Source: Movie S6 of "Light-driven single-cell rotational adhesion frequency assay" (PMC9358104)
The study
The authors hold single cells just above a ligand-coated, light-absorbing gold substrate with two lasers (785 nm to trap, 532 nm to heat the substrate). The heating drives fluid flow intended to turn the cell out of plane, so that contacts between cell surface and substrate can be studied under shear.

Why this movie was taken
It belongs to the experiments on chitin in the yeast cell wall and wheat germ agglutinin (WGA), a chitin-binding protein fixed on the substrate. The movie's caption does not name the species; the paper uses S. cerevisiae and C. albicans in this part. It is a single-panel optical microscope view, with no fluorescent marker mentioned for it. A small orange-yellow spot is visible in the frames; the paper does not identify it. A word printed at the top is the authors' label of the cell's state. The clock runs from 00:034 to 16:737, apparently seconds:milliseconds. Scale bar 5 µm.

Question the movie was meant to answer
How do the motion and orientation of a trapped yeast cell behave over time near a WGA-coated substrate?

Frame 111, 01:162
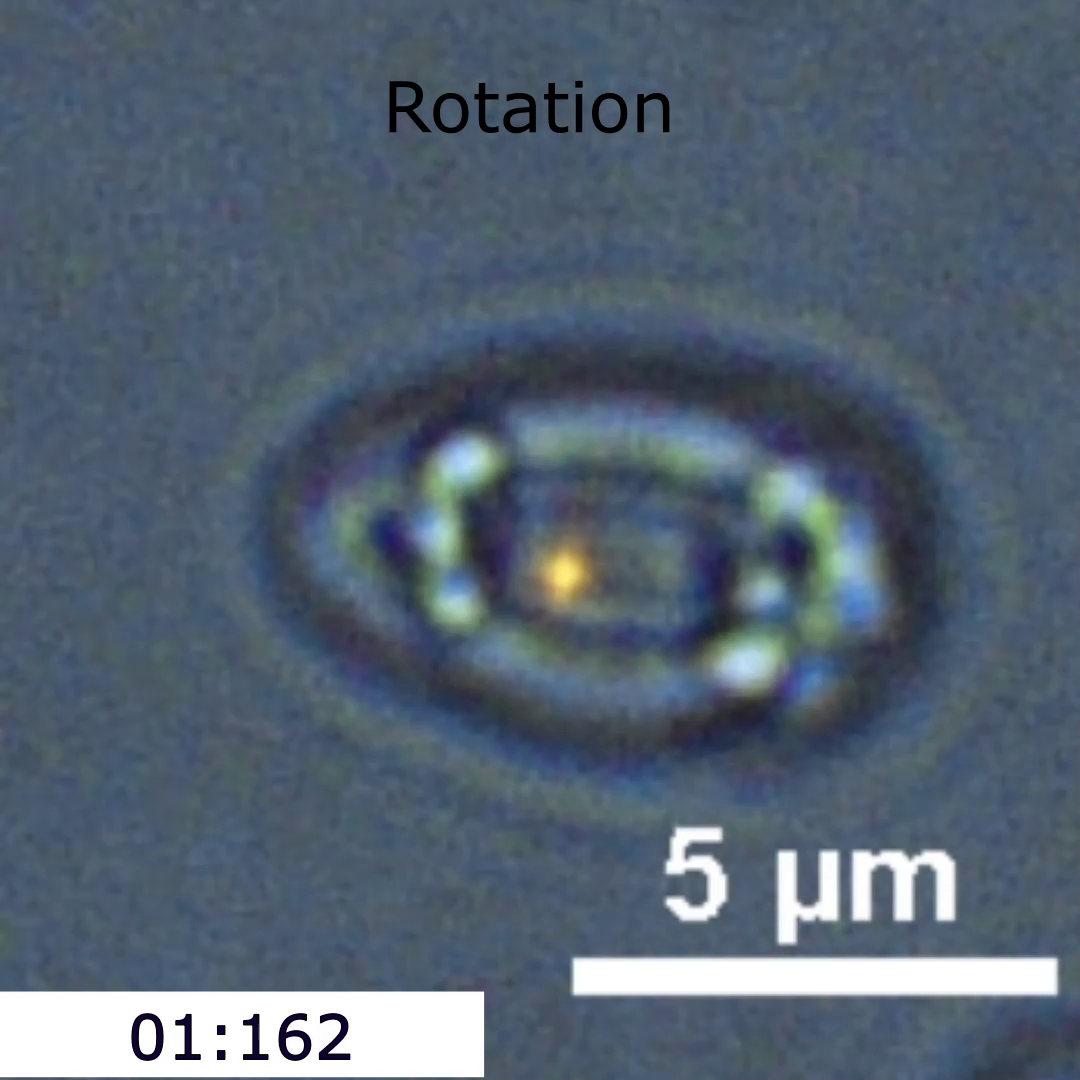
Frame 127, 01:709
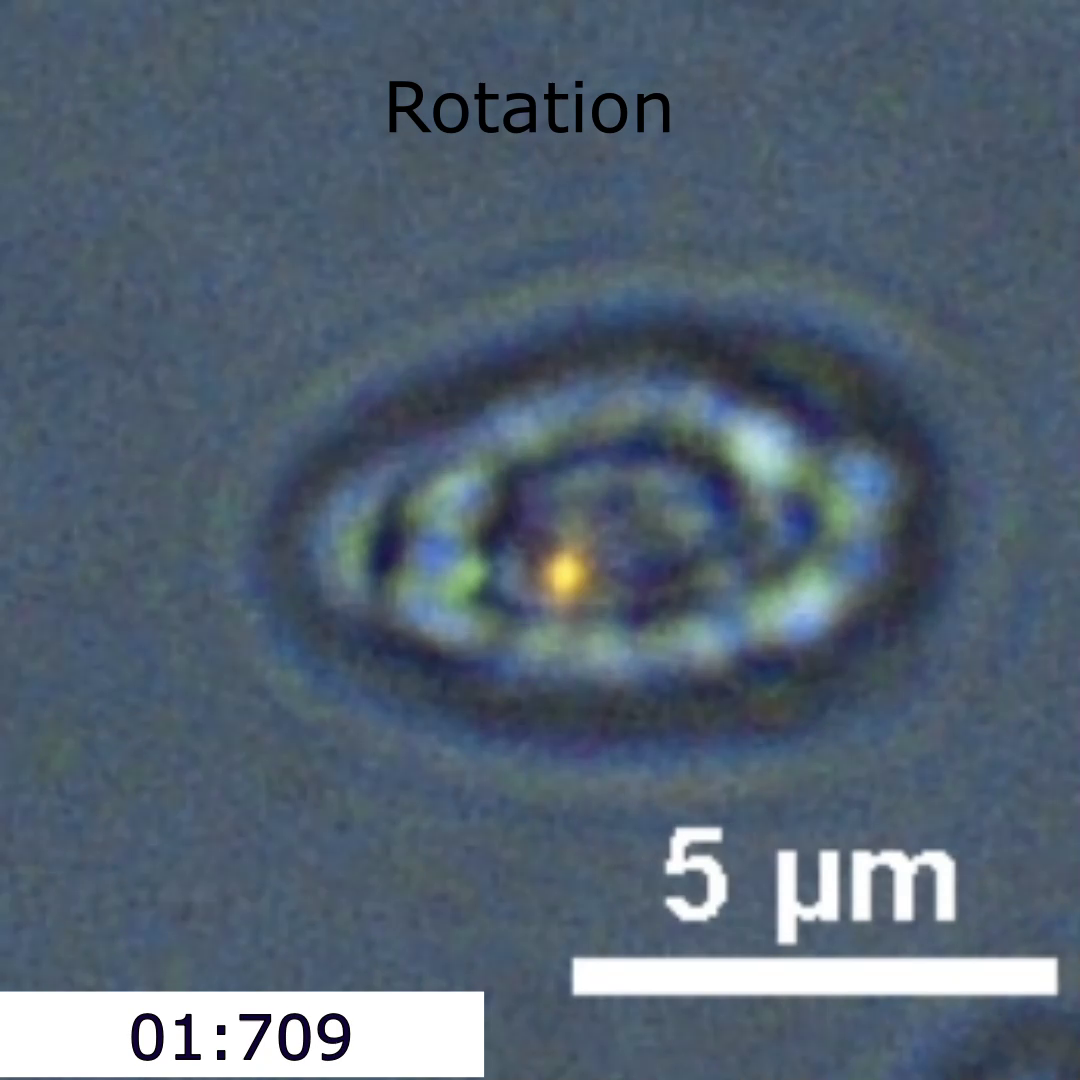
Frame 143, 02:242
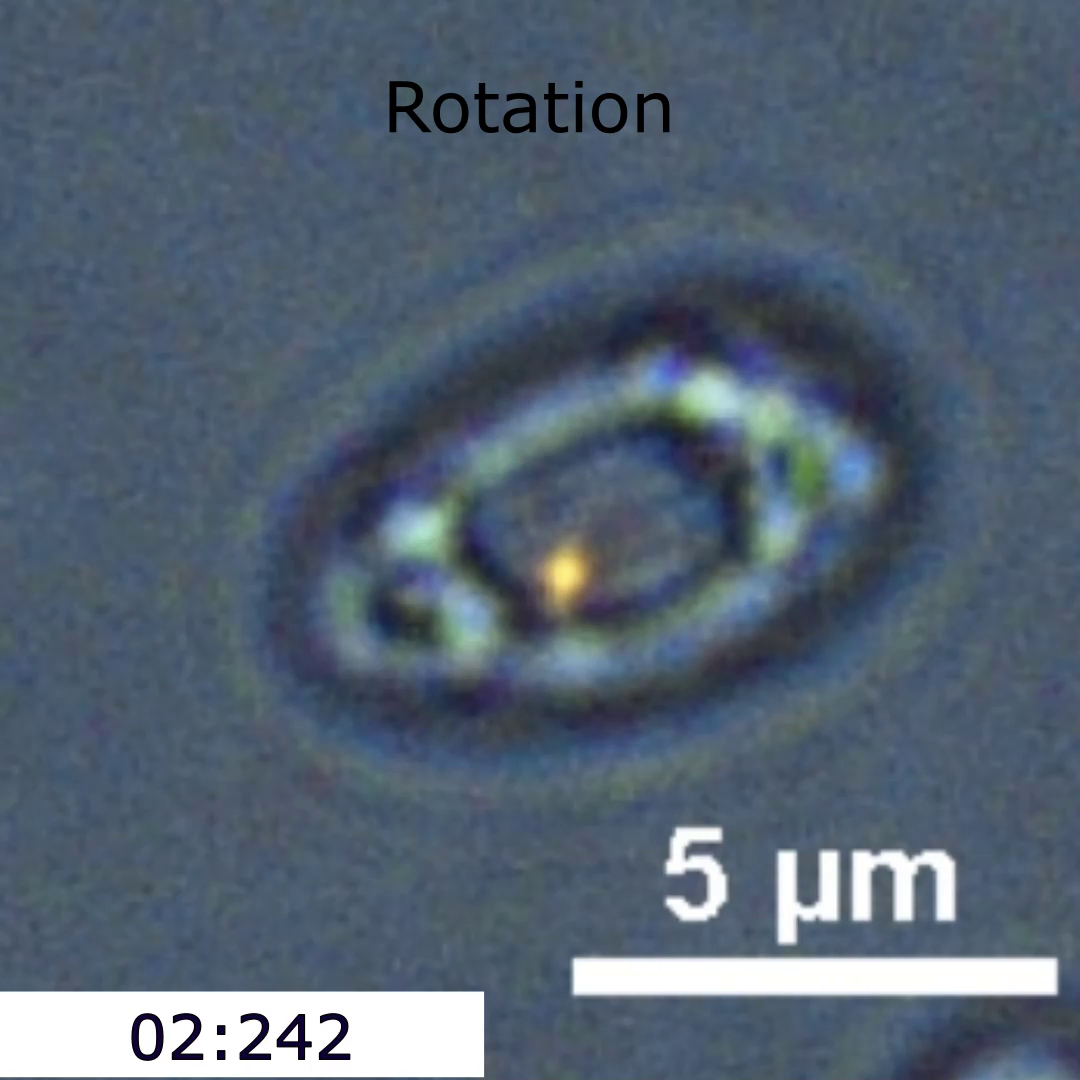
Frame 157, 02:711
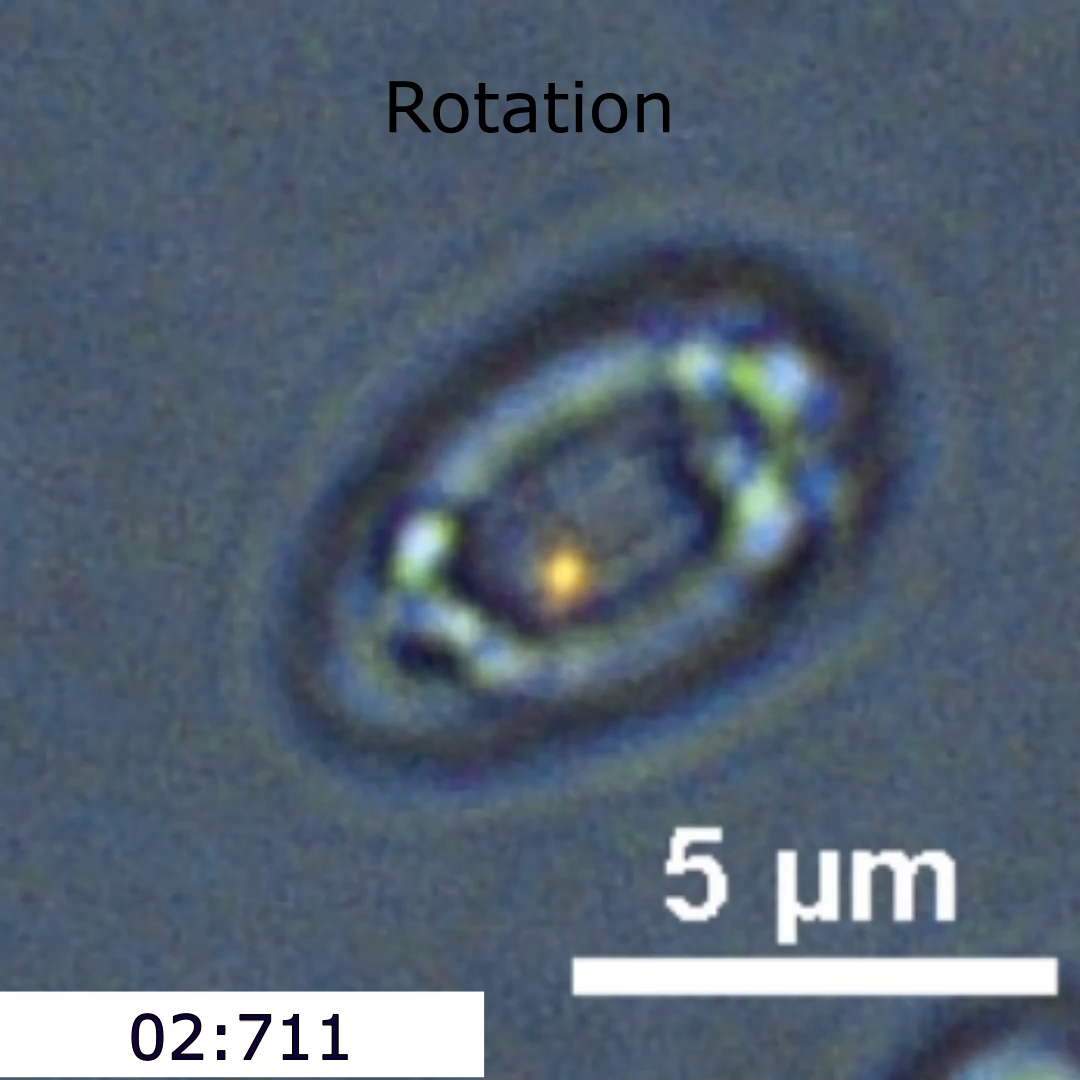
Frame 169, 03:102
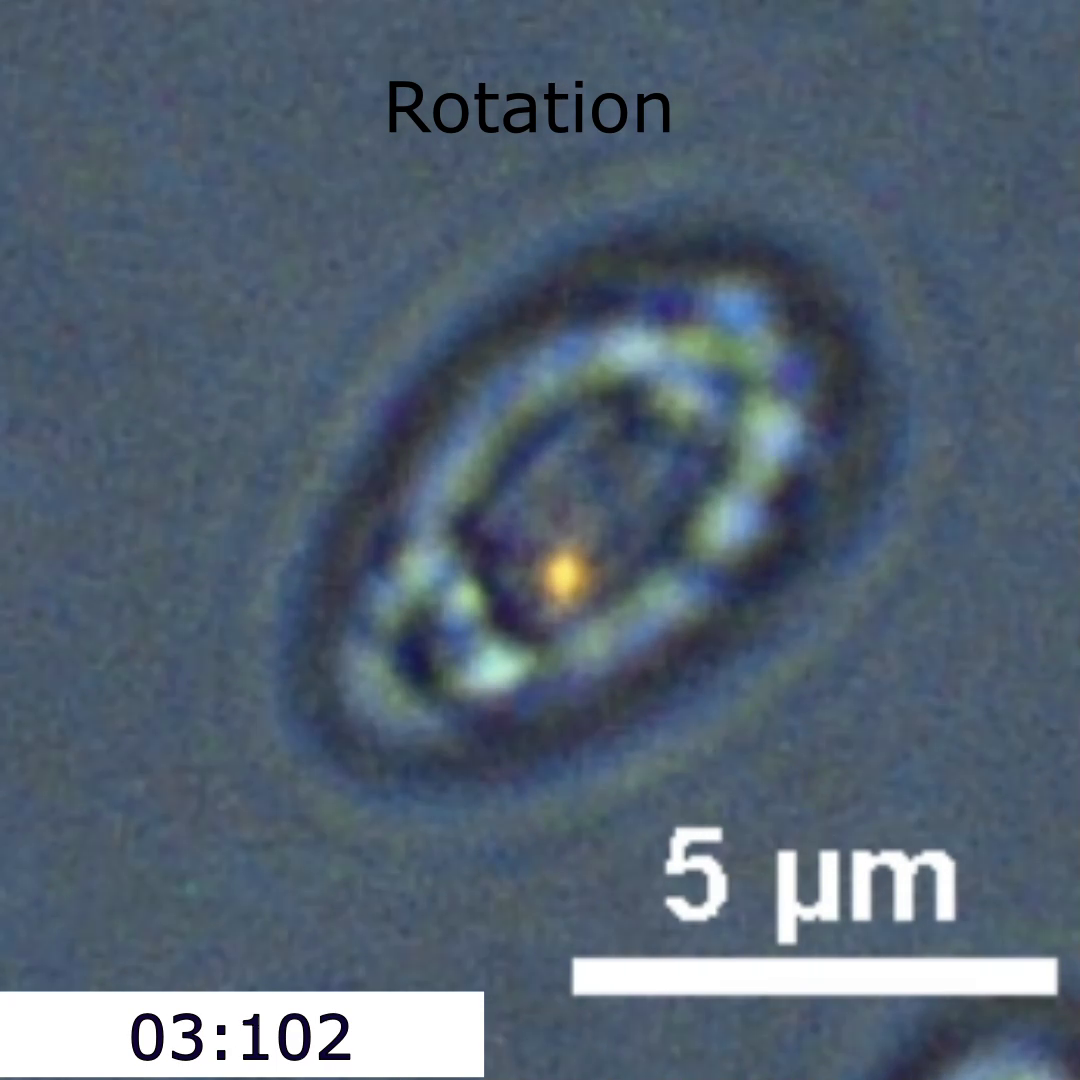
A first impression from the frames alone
No catch on the first two passes, then a catch on every traced pass: the wall patch or its gap to the WGA seems to change state. In the frames, the later-held face passes the viewer at about 01:35 and 02:84 without slowing. It is then caught at about 04:34, 07:92, 12:43 and, weakly, 15:2, with no traced free pass in between. With so few passes this could be chance. Two free passes followed by four catches is more suggestive of a switch than of a fixed binding probability per pass. Inferred causes are: the cell settling closer to the substrate; the patch being primed by earlier brief contacts (mannoprotein cover displaced, or WGA left on the wall); or the in-plane swing carrying the patch onto denser WGA. A trap-favoured orientation alone does not explain why the first two passes were free.

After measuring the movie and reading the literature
Yeast face sticks only after two free turns
In one movie of one cell, the same face of a rolling yeast passed freely 2 of 2 times and was then stopped 4 of 4 times, but six passes by a cell that was also drifting cannot show that its wall or its gap to the surface switched.

The claim that the wall or its gap changed state needs many passes per cell, a gap measurement and a blocked control. None is available, so only the order of events can be judged.

That order is real, in one cell. I put the cell in its own frame and compared each frame with the view seen during the longest stop. The face came round at frames 117 and 161 and passed without slowing. On the next four arrivals it was stopped, for about 2.1, 3.1, 1.4 and 0.3 s, at the same roll phase, with no free pass between. Independent templates and the authors' labels agree. The fourth stop is weak. The clip starts mid-rotation, and a jump at frame 576-577 hides a seventh pass.

The cause is untested. Two free passes coming first among six has a 1 in 15 chance under random order, before allowing for choice after viewing. The passes were also unequal: the laser spot moved along the cell's long axis from 0.70 um off centre at pass 1 to near zero at the last two holds, and the cell turned in plane from 177 to 259 degrees. The free passes are the two most off-centre ones. I infer that a sticky face met the coating under changing contact. Against this, the shift between the last free pass and the first catch was only about 0.15 um, and the cell later swung back close to its pass-2 pose while still held. A lasting sticky state is not favoured either, since the last two holds shorten. Rim and fine contrast show no settling, but bright-field would miss tens of nanometres.

In Movie S3 (ConA by the paper's text) a cell rolled about 14 s with only brief pauses, then stopped for 0.9, 6.2, 4.5 and at least 7.9 s on different faces; 2 of 3 released faces clearly passed freely again. Its in-plane angle was fairly steady before the stops, so late onset there did not need in-plane drift, which counts against my reading as a general one.

The paper plots late onset in Fig. 3b, citing sliding that promotes bonds, and reports orientation-specific stops for this movie, assigned to bud scars. Fig. 4 has lifetimes, not pass order. The nearest other paper opened, PMC5349612, shows rolling cells slowing at the same patches each turn. What is left as new is the order of six passes in one cell: a small, under-powered detail, with a true contact-history switch at about 6%.

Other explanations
1. Constant-probability binding in a lucky order (about 0.25). For: 1/15 under random order, post-hoc choice, unseen earlier passes, one lost pass; S3 mixes catches and free passes. Against: nothing decisive.
2. Settling closer to the substrate (about 0.1). For: would give late onset in both this movie and S3. Against: at the held face, rim minima (57-63), fine contrast (1.42-1.50) show no trend from pass 1 to hold 4; cell length and width nearly stable (231-241 and 143-147 px, medians). Bright-field cannot exclude gap changes of tens of nanometres.
3. Priming of the patch by contact (about 0.07). For: the order itself; the paper says sliding promotes new interactions; S3 stops were 0.9, 6.2, 4.5 and at least 7.9 s. Against: holds 3 and 4 shorten here, and S3 faces pass freely after being held.
4. Trap-favoured orientation without adhesion (about 0.05). Against: the same phase ran at full speed twice; WGA+GlcNAc cells mostly keep rotating (Fig. 4c). For: the hold-1 swing pivots only 0.16 um from the laser spot, so a tether and the trap are not separable.
5. Labelling or registration artefact (under 0.03): independent templates agree.

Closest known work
Nearest opened paper apart from the source: PMC5349612 (passages). Rolling HL-60 cells dwell at the same surface patches on every turn; the authors note the pattern may not repeat if the rotation plane shifts. Same: patch-locked slowing, turn after turn. Different: cell, receptor, and no free-then-caught order in the passages read.
PMC9358104 (opened, source): same assay, orientation-specific stops, late onset on ConA; no per-pass order on one face.
PMC4457901 and PMC4989244 (abstracts only): mechanical stress activates Als5p and Flo1p/Flo11p adhesion in yeast; bulk, other molecules.
Left as new: only the order free, free, held x4 on one face in one cell. Searches for adhesion memory returned nothing on point, which is weak evidence of absence.

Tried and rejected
Focus and size proxies for settling: no trend. Hidden slowing in pass 2: at most one frame, though phase was measured against a turn that ends at pass 2. Pivot of the hold-1 swing: fitted to 0.35 px rms, about 5 px (0.16 um) from the spot. Movie S3: 10 to 25 detected free passes before each held face was first caught (every third frame kept, so some peaks are missed), with 0.2 s pauses at frames 304 and 373 before the long stops. Two processing runs failed for memory and library reasons.

